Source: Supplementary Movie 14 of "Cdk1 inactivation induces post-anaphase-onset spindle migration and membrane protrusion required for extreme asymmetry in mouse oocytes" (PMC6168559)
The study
The authors film live mouse oocytes, removed from their follicles, through the first meiotic division, and use drugs to ask how the spindle, chromosomes, actin and cell-cycle regulators relate to changes in cell shape.

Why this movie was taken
It shows one oocyte given nocodazole, a drug that depolymerises microtubules, at 6 h after germinal vesicle breakdown (GVBD), when most spindles lie near the cortex. Companion movies show DMSO or other drug treatments. Brightfield shows the whole oocyte; in this series chromosomes are red (H2B-RFP) and microtubules green (SiR-Tubulin), as maximum projections of a 50 µm stack. The colours are taken from companion movies, as this movie's own description was not available. Single panel; the clock is hours:minutes after GVBD, from 06:00 to 14:00, with 97 frames about 5 min apart. No scale bar value is known for the movie. It is unsure whether the drug stays on throughout.

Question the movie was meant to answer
After nocodazole, what happens to the spindle and chromosome signals and to the oocyte's outline over time?

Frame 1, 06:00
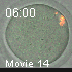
This is a mouse oocyte in meiosis I, a large round cell inside its zona pellucida, the glycoprotein shell seen as a paler surrounding band. In other work, microtubules build a barrel-shaped spindle after GVBD, and cytoplasmic actin helps move it to the cortex. Chromosomes near the cortex, through Ran-GTP, induce an actin cap ringed by myosin II. Once kinetochores are attached and the spindle checkpoint is satisfied, APC/C destroys cyclin B1 and securin, Cdk1 activity falls, homologues separate and a small polar body is pinched off. Nocodazole removes the microtubules and normally keeps the checkpoint active, so the experiment asks what chromosomes and cortex do without a spindle, and whether cell shape still changes.

At 06:00 the H2B-RFP chromosomes already sit eccentrically, clumped just beneath the cortex, with a small group apart from the main mass. The oocyte shows no clear spindle: the tubulin signal is only scattered speckle, with perhaps some overlap on the chromosomes. Microtubules have probably already depolymerised after the chromosomes were carried here, though weak SiR-tubulin labelling could also hide a spindle. The outline is smooth and nearly round, with no polar body, consistent with an oocyte that has not yet begun anaphase.

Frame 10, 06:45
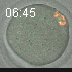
The chromosomes are losing their compact grouping but staying at the cortex. Until about 06:20 the H2B-RFP mass holds together beneath the membrane while the small outlying group comes to lie against the cortex. From 06:30 the mass loosens, and by 06:40-06:45 it is an open, ring-like cluster of clumps around a gap, with the outlier no longer clearly separate. This is not a tidy parting into two sets, so it does not look like anaphase.

With no spindle visible, kinetochore fibres are probably no longer holding the bivalents in a plate. In other work, nocodazole-treated metaphase II oocytes form chromosome clusters held close to the cortex, which becomes polarised over them [PMC3690527]; a similar attraction may act here. The few tubulin specks among the chromosomes could instead be short, drug-resistant microtubules, but they barely exceed the background.

The cortex already responds. At 06:15-06:20 it dents beside the outlying chromosomes, and the dent slides away from them as it fades by 06:30, probably a brief contraction passing along the cortex. On the opposite side the oocyte draws back from the zona; nothing protrudes or furrows.

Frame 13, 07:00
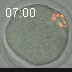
The chromosomes keep dispersing beneath the cortex, now as smaller separate clumps rather than one connected ring. Between 06:45 and 07:00 an outer string stays along the membrane, while two heavier clumps on the inner side shift slightly into the cytoplasm, widening the gap between them. The inner and outer rows could suggest homologues parting, but they are uneven, nearly joined at their ends and without a spindle between them. Bivalents scattering after losing kinetochore fibres remains more likely, although the projection hides their depth.

Tubulin signal appears only as small, changing spots on or beside chromosomes, so short residual microtubules remain possible. The outer chromosomes' persistent closeness to the membrane would fit actin-based tethering, but actin is not labelled.

The cortex on the flank away from the earlier dent now indents faintly at 06:50-06:55 and smooths again by 07:00. By then a fine dark border runs inside the membrane past the chromosomes, leaving a thin strip of smoother cytoplasm, perhaps the first sign that a chromatin-induced actin cap is excluding organelles. The oocyte forms no bulge or furrow, so there is still no sign of polar body extrusion.

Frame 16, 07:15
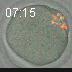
The oocyte cortex now outlines a shoulder over the chromosomes, although no spindle is visible. A shallow notch forms beside them at 07:05 and slides away along the cortex by 07:15, making the region between it and the other flank look like a low, broad bulge. The cortex at the crest does not move outward, so the flank pulling in shapes the bulge more than a push from inside. Smooth, granule-poor cytoplasm fills part of it, between the chromosomes and the membrane. In other work, DNA near the cortex induces an actin cap inside a myosin II ring and clears cortical granules, without needing a spindle [PMC3179692], so such a cap and ring could explain both features. Falling Cdk1 activity could also release cortical contractility, but the drug's expected checkpoint arrest argues against this, and neither actin nor Cdk1 is reported here.

The chromosomes form an open ring at 07:05, then break into scattered clumps, some in its former gap. The inner and outer rows were therefore transient, weakening the case for homologue separation. Tubulin signal still only flickers on the chromosomes. No furrow closes off the bulge, so it is not yet a polar body.

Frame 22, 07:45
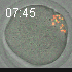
The oocyte cortex sends repeated shallow contractions along its flank but makes no progress toward a polar body. A new notch forms beside the chromosomes at 07:25, then slides away from them and flattens by 07:40. At 07:45 another, sharper one appears back at the starting place, and the smooth cytoplasm beside it looks narrower. Indentations that start in the same place about every 20 minutes and travel outward suggest pulses of myosin II contraction leaving the rim of a chromatin-induced actin cap, though neither is labelled. A cleavage furrow would instead stay in place and deepen.

The chromosomes continue spreading along the cortex. A larger cluster repeatedly rearranges, while a smaller group stretches away along the membrane, leaving a clearer gap by 07:40-07:45. The groups are unequal and remain side by side beneath one bulge, so this looks like bivalents scattering rather than homologues separating. Actin-based forces probably contribute.

Tubulin spots brighten among the chromosomes around 07:25-07:30, then fade and reappear elsewhere. Residual microtubules may grow and shrink there, but they assemble no visible spindle.

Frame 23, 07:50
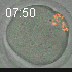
The oocyte keeps the notch beside its chromosomes for another five minutes but does not advance toward division. The notch seen at 07:45 is slightly deeper and has begun to move away from the chromosomes, so the bulge's base looks a little broader rather than pinched. No matching ingression appears on the other side. A contraction pulse leaving the rim of a chromatin-induced actin cap could move like this, whereas a cytokinetic furrow should close in on the bulge; actin and myosin remain unlabelled.

The two chromosome groups stay separate. The smaller one becomes a string along the cortex, its far end now almost touching the membrane, while the larger remains an open cluster of changing clumps. This supports actin-based tethering at the cortex, though the projection could exaggerate the contact.

Tubulin signal is weak among the chromosomes, with only a faint patch in a different part of the larger cluster. Any residual microtubule focus still comes and goes without forming a spindle.

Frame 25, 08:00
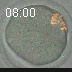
The oocyte relaxes the notch beside its chromosomes instead of deepening it. The indentation moves farther along the flank at 07:55 as it grows shallower, and by 08:00 the membrane runs almost smoothly over the low bulge. A dent that travels away and fades argues against an advancing cleavage furrow and fits a passing cortical contraction, probably by myosin II around an actin cap. Smooth, granule-poor cytoplasm still lies under the membrane where the notch was, and a thin strip is now visible beyond the smaller chromosome group, so the organelle-excluding cap may extend along both flanks.

The two chromosome groups move closer together: clumps partly bridge their gap at 07:55, and only a small gap remains at 08:00. The smaller group's far end also sits slightly farther from the membrane, so any cortical tether is loose. Reversible spacing fits drifting bivalents better than anaphase.

Tubulin spots shift again within the larger cluster, but a similar speck outside the oocyte shows that not every spot need be a microtubule. No spindle is visible.

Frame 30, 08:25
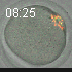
The oocyte cortex contracts twice more beside the chromosomes, without a lasting furrow. The notch returns at 08:05-08:10, flattens by 08:15-08:20 and re-forms at 08:25. Meanwhile granule-poor cytoplasm thickens into a wedge beneath it, and a dark border between granular and smooth cytoplasm straightens and runs from the notch past the chromosomes to the other flank. The whole bulge is therefore becoming an organelle-poor segment, as expected over a chromatin-induced actin cap, although an obliquely seen membrane fold could add to the dark line. Myosin II pulses at the cap's edge probably make the notch, but neither is labelled. The other flank has no matching notch, so the bulge is not being pinched off.

The two chromosome groups merge by about 08:10 and by 08:25 form one wedge of clumps under the bulge. This regrouping further weakens the case for separating homologues; cortical flow or contraction may be gathering the bivalents.

Tubulin signal recurs in a gap on the cluster's cortical side from 08:10 and is brighter within the cluster at 08:25, so a few residual microtubules are more plausible, but no spindle is visible.

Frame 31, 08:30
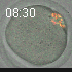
The oocyte renews the contraction beside its chromosomes, and the bulge becomes slightly fuller. The notch is at its deepest in this pulse at 08:30. The cortex over the chromosomes springs outward, but the whole oocyte shifts the same way and accounts for most of this, leaving only a small real extension of the bulge. The part of the cluster beside the notch now lies closer to the membrane, so the smooth wedge there has thinned, while the cluster as a whole is no nearer the cortex. The dark border still runs from the notch to the other flank, leaving a lens of smooth cytoplasm at the bulge's other end. Organelles are probably still excluded by a chromatin-induced actin cap. The opposite flank stays nearly smooth outside, so no furrow is closing.

The chromosomes open from a wedge into a looser, ring-like cluster, another reversible rearrangement rather than two separating sets. The brightest tubulin spots fade, leaving weak signal in gaps and on the cortical side, with no spindle.

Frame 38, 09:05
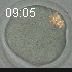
The oocyte cortex now contracts on both sides of the chromosomes, though only weakly. The original notch smooths out by 08:40-08:50, returns sharply at 08:55, then slides away from the chromosomes and softens by 09:05, so it is still a passing pulse rather than steady ingression. From about 08:45 the opposite flank, which had dented only faintly before, becomes concave and stays so, leaving the bulge as a broad shoulder between two shallow indentations. This would fit a myosin II ring around a chromatin-induced actin cap, contracting unevenly along its rim. A very early furrow is possible, but the base stays wide and neither side closes in.

The dark border of the granular cytoplasm now bows inward around the chromosomes and curves out to the newly indented flank, so the chromosomes lie in a pale, organelle-poor pocket rather than beside one. The string of clumps at that end rounds up into a small ring by 09:00, still joined to the main cluster, so bivalent drift remains likelier than segregation. Weak tubulin signal persists in the gaps without forming a spindle.

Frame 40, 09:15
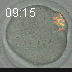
The oocyte cortex folds in on both flanks of the chromosomes, but by turns rather than together, making the bulge a better-defined dome. At 09:10 the newer indentation is at its deepest while the original flank is shallow; by 09:15 the newer one has eased to a small notch and the original has sharpened again. At 09:10 an oblique dark line runs from the newer indentation toward the chromosomes, with smooth cytoplasm between it and the membrane, and is fainter by 09:15. It is probably the border where a chromatin-induced actin cap excludes organelles, though a membrane fold could contribute. Notches on both flanks fit a contractile myosin II rim, but their alternation and the wide base do not look like an early furrow closing.

The H2B-RFP chromosomes spread along the cortex beneath the dome. A short string lies against the membrane near the original notch, and two clumps separate from the cluster at the other end. These unequal groups still suggest scattered bivalents, perhaps drawn along by cortical actin, rather than homologue segregation. Weak tubulin signal remains among them without forming a spindle.

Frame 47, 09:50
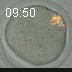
The oocyte relaxes both cortical indentations, so the dome flattens back into a broad, low shoulder instead of becoming a polar body. The newer notch largely disappears by 09:20. The original stays in place beside the chromosomes, deepest again at 09:30, and then grows shallower until only slight unevenness remains by 09:50. An early furrow therefore looks unlikely. A myosin II rim pulsing around a chromatin-induced actin cap still fits better, though neither is labelled. The dark border of the granular cytoplasm stands out again at 09:20-09:25, running from the original notch behind the chromosomes to the other flank, so the organelle-poor pocket outlasts the notches.

The H2B-RFP chromosomes gather as the cortex relaxes. The string beside the original notch leaves the membrane, and most clumps condense into a compact group slightly deeper in the cytoplasm. A short tail of clumps stretches to the cortex at the other end by 09:40 and remains close. This could reflect local actin tethering while weaker cortical pull lets the rest regroup. Brief parallel rows inside the group are not separating sets. Tubulin signal overlaps the group, perhaps as residual microtubules helping cluster it, but forms no recognisable spindle.

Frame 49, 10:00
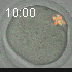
The oocyte draws its scattered chromosomes into one tighter cluster beneath the cortex. The tail that stood apart at 09:50 is joined to the main group by 09:55, and by 10:00 nearly all clumps form a single patch, with its outer end still close to the membrane. The whole oocyte shifts slightly, which accounts for much of the patch's displacement, but not for its compaction. Merging again argues against homologue segregation; cortical actin or residual microtubules could be gathering the bivalents. Tubulin signal overlaps the cluster but shows no spindle poles or fibres.

At the cluster's tail side, the granular cytoplasm again ends at a curved border, clearest at 10:00, leaving a wedge of smoother cytoplasm under the membrane. An organelle-excluding actin cap therefore probably persists even though the notches relaxed. The shoulder looks a little more angular where the cortex flattens beside it, perhaps renewed tension at the cap's rim, but no furrow forms.

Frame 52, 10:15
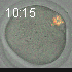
The oocyte holds its chromosomes in one cortical cluster while the cortex around them tightens slightly again. By 10:10 the flank with the original notch turns faintly concave and remains so at 10:15, while the opposite flank stays flattened, so the chromosome-bearing shoulder projects a little more. This weak tightening fits myosin II at the rim of a chromatin-induced actin cap, and nothing advances as a furrow would.

Smooth cytoplasm persists around and beside the cluster, its dark curved border sharpening at 10:10 and fading by 10:15. Organelles are probably still excluded there, though the border's visibility varies with focus.

The H2B-RFP cluster opens slightly around small gaps. One clump briefly stands apart near the membrane and then lies back against the group, while a short string extends inward and leaves a clump at its tip. These are small, unequal rearrangements of bivalents, with no segregation. Tubulin signal still overlaps the cluster without forming poles or fibres.

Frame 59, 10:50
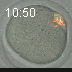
The oocyte brings its chromosomes closer to the cortex again while the cluster loosens on its cytoplasmic side. After staying compact to 10:20, the H2B-RFP cluster lengthens at 10:25, and by 10:40 its outer edge lies almost against the membrane. Short strings of clumps trail inward, one isolated at 10:30, rejoined by 10:45, then separate again at 10:50. Cortical actin or actin-driven cytoplasmic flow is probably drawing in the nearest bivalents while others lag; in other oocytes the polarised cortex attracts chromatin detached from its spindle by nocodazole [PMC8448345]. The unequal, reconnecting strings still do not look like separating homologues.

The cortex on the original-notch flank comes and goes between nearly straight, at 10:30, and gently concave, at 10:35 and 10:50. The pulses are now much weaker than the notches of two hours earlier, but still suggest intermittent myosin II pull at the actin cap's rim. The opposite flank stays nearly straight and no furrow forms.

Tubulin signal remains mostly within the main cluster, while the trailing clumps show little. Residual microtubules are therefore unlikely to be pushing those clumps inward.

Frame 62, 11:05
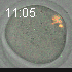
The oocyte keeps a shallow cortical concavity while its chromosomes regroup and nearly shed a small set. The original-notch flank stays faintly concave, with a slight crease, from 10:55 to 11:05 and neither deepens nor clears. This could be weak residual tension from myosin II at an actin cap's rim, though neither is labelled, and it leads to no furrow.

The trailing H2B-RFP clump on the cytoplasmic side fades at 10:55 and is no longer distinct by 11:00, having probably rejoined the cluster or become hidden in the projection. Meanwhile, the cluster's other end stretches along the cortex at 11:00 and by 11:05 rounds into a compact clump, held to the rest by at most a faint link. Such a small group beside a much larger one suggests a few bivalents drifting together, rather than homologue segregation.

Tubulin signal brightens within the main cluster at 11:00, then dims, while the rounded clump keeps overlapping signal. Residual microtubules might bind these chromosomes together, but no spindle forms.

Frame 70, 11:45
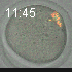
The oocyte spreads its chromosomes along the cortex again, turning the rounded cluster into an arc beneath the membrane. The small set that had nearly pinched off is firmly reconnected by 11:10, then draws out into a string that runs along the cortex by 11:40. The cluster's other end reaches almost to the membrane by 11:40-11:45. The rejoining supports drifting bivalents over homologue segregation. Cortical actin or its flow probably spreads the nearest chromosomes, while one clump on the cytoplasmic side repeatedly detaches, rejoins and is almost separate again at 11:45.

Tubulin signal lines the cortical side of the cluster around 11:10-11:35, in the space between chromosomes and membrane. By 11:45 the middle of the cluster has emptied, leaving a faint patch of tubulin signal on the arc's cytoplasmic side. Residual microtubules might be gathered in these places, but they form no poles or fibres. The detached clump now overlaps tubulin signal too, weakening my 10:50 argument that trailing clumps lack microtubules.

The cortex on the original-notch flank shows only slight flattening and creasing, and no furrow follows.

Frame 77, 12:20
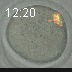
The oocyte gathers its chromosome arc back into a compact cluster, and tubulin signal becomes more prominent within it. By 11:50 overlapping H2B-RFP and tubulin signals fill the arc's emptied middle, where the faint tubulin patch lay. Chromosomes may be drawn onto a residual microtubule focus there, although tumbling in depth could look the same in projection. The cluster opens briefly around a gap at 12:00, then is compact again by 12:10-12:20 as the cortical string shortens into it. The inward clump mostly stays beside the cluster, intermittently linked to it.

At 12:10 tubulin shows again on the cluster's cortical side, and at 12:20 a bright spot lies within it, when tubulin relative to H2B-RFP is about as high as it has been. This makes residual or slowly regrowing microtubules more plausible, particularly if the drug is weakening, but no bipolar spindle or anaphase separation follows.

A small chromosome projection now reaches almost to the membrane, consistent with cortical actin tethering. The original-notch flank is only gently flattened, with no furrow or polar body.

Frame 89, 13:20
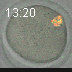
The oocyte gathers nearly all its chromosomes into one rounded cluster, with the stray clumps drawn in rather than shed. The inward H2B-RFP clump stays loosely attached until 12:40 and has merged by 12:50. The tail along the cortex shortens through 13:00 and is gone by 13:20. One edge of the cluster stays almost against the membrane, so cortical actin probably still tethers it while the rest compacts.

The cluster opens around a gap at 12:30, with tubulin signal inside, closes by 12:40 and opens again at 13:10. The bright spot of 12:20 does not persist, but tubulin signal over the chromosomes as a whole stays slightly above its level of the early hours. A few microtubules may be persisting or regrowing there and holding the bivalents together, although no poles or fibres appear and some overlap could be bleed-through.

The cortex stays smooth, with only a gentle shoulder over the chromosomes, so its earlier pulsing has quietened. The missing polar body fits continued checkpoint arrest, since in other work nocodazole prevents cyclin B1 destruction in mouse oocytes [PMC3220673]. It is weak evidence alone: one companion DMSO oocyte has its polar body before 08:00, but another still holds a metaphase spindle near 13:50.

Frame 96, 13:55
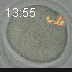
The oocyte pulls its rounded chromosome cluster open again, so the compaction at 13:20 was another temporary gathering rather than a stable end state. The H2B-RFP cluster lengthens inward from 13:25, and clumps project from its cytoplasmic side by 13:40. By 13:50-13:55 they form a crooked string joined by a thin bridge to the larger group, which has moved closer to the membrane. Cortical actin probably holds the larger group while cytoplasmic flow or drift draws the others away. The unequal, connected groups, without poles or fibres between them, do not look like homologues in anaphase.

Faint tubulin signal fills the gap at 13:50 but is weaker there by 13:55, so any residual microtubules in it are not reliably holding the bivalents together. The pale, organelle-poor pocket around the chromosomes is no longer distinct; only a darker, fairly smooth patch lies between the string and the cortex, so continued organelle exclusion by an actin cap is uncertain. The nearby cortex stays gently flattened without a furrow; eight hours after treatment began, this oocyte has shown repeated chromosome scattering and earlier cortical pulsing but no polar body.

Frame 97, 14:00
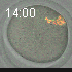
The oocyte ends the movie with its chromosomes still scattering beneath the cortex, and with no polar body. The inner H2B-RFP string moves a little farther into the cytoplasm, although the oocyte as a whole shifts slightly the other way, and its bridge to the larger group thins and dims without clearly breaking. The larger group closes into a small ring whose outer edge stays near the membrane, so cortical actin probably still holds it while the string drifts. The sets remain unequal, and earlier gaps closed again, so this is unlikely to be homologue segregation.

Tubulin signal lies along the bridge, perhaps a residual microtubule focus, but no poles or fibres form. The cortex over the chromosomes is gently flattened without a furrow, and the oocyte ends with a smaller outline and a wider space beneath the zona on the far side. Chromatin near the cortex therefore seems able to alter the cortex for hours without a visible spindle, while division fails, probably through continued checkpoint arrest, the lack of a spindle to position a furrow, or both.

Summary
In an untreated mouse oocyte, the meiosis I spindle holds and separates homologues, while cortical actomyosin shapes the polar body. This oocyte seems to lose the first activity but keep some of the second. At 06:00 its chromosomes are already clumped beneath the cortex, without a clear spindle. They open into an irregular ring by 06:45 and scatter by 07:00-07:50. They then repeatedly merge and spread: regathered by 10:00, an arc at 11:45, a rounded cluster at 13:20 and a ring with an inward string at 14:00. They remain close to the cortex, probably through actin.

The cortex beside them dents first at 06:15, then about every 20-30 minutes from 07:05 to 09:15. Most dents begin near the chromosomes and slide away as they fade. They outline a low bulge whose crest does not grow outward. The other flank is most indented at 08:45-09:15, out of step with the first. Both relax by 09:50, and only weak concavity follows. An organelle-poor pocket holds the chromosomes from about 08:40 and fades by 13:20. Myosin II around a chromatin-induced actin cap could explain this; in activated eggs such a cap protrudes even in nocodazole [PMC3179692]. No furrow completes and no polar body forms, probably through checkpoint arrest, the missing spindle, or both.

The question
The movie answers this partly. No recognisable spindle appears at any time; tubulin signal is only specks and weak patches, mostly over chromosomes, rising slightly after 11:00. Companion DMSO oocytes show bright bipolar spindles with the same dye, so microtubule loss is more likely than weak labelling, but it happened before the first frame. Part of the overlap could be bleed-through. The chromosomes persist and rearrange reversibly near the cortex, without convincing anaphase (06:00, 07:50, 11:05, 14:00). The outline changes from nearly round to a low shoulder with passing notches, then smooths without a polar body (14:00). One companion DMSO oocyte has a polar body by 07:55; another stays round, with a cortical spindle, for nearly eight hours, so a missing polar body alone does not prove arrest. The outline result is clearest; its cause is not shown, as there is one oocyte and no actin, myosin or cyclin B1 reporter.

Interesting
1. Contraction pulses leave the chromosome-bearing cortex without a visible spindle (06:15-06:30, 07:05-09:05). Each is only about 1% of the cell's diameter deep and travels roughly a tenth of it in 15 minutes. In starfish, one myosin II wave crosses the oocyte as Cdk1 falls [PMC5636809]; here the pulses are local and repeated, presumably with Cdk1 high. I am confident that notches recur, fairly confident of their outward travel, and unsure of the cause. Image F-actin, myosin II and cyclin B1, and inhibit ROCK, Arp2/3 or Ran-GTP signalling.

2. Chromosomes repeatedly scatter and regather, and small groups detach and rejoin (11:05-11:10). Cortical actin flow could spread them, while residual microtubules or chromosome adhesion gather them. I am confident of the regrouping but unsure of the forces. Track kinetochores in 3D, comparing higher nocodazole, cytochalasin and washout; fixed tubulin staining would test for residual microtubules.

3. The oocyte's outline shrinks by about 9% in area over eight hours while the zona stays still, and its far side keeps drawing away from the zona to the end. A companion DMSO oocyte kept its area within about 1% in most frames measured over nearly the same time. Volume loss, or rounding out of the focal plane under tension, could explain this; I am confident of the change but not of its cause. Measure volume in 3D and cortical tension at both poles, with several controls.

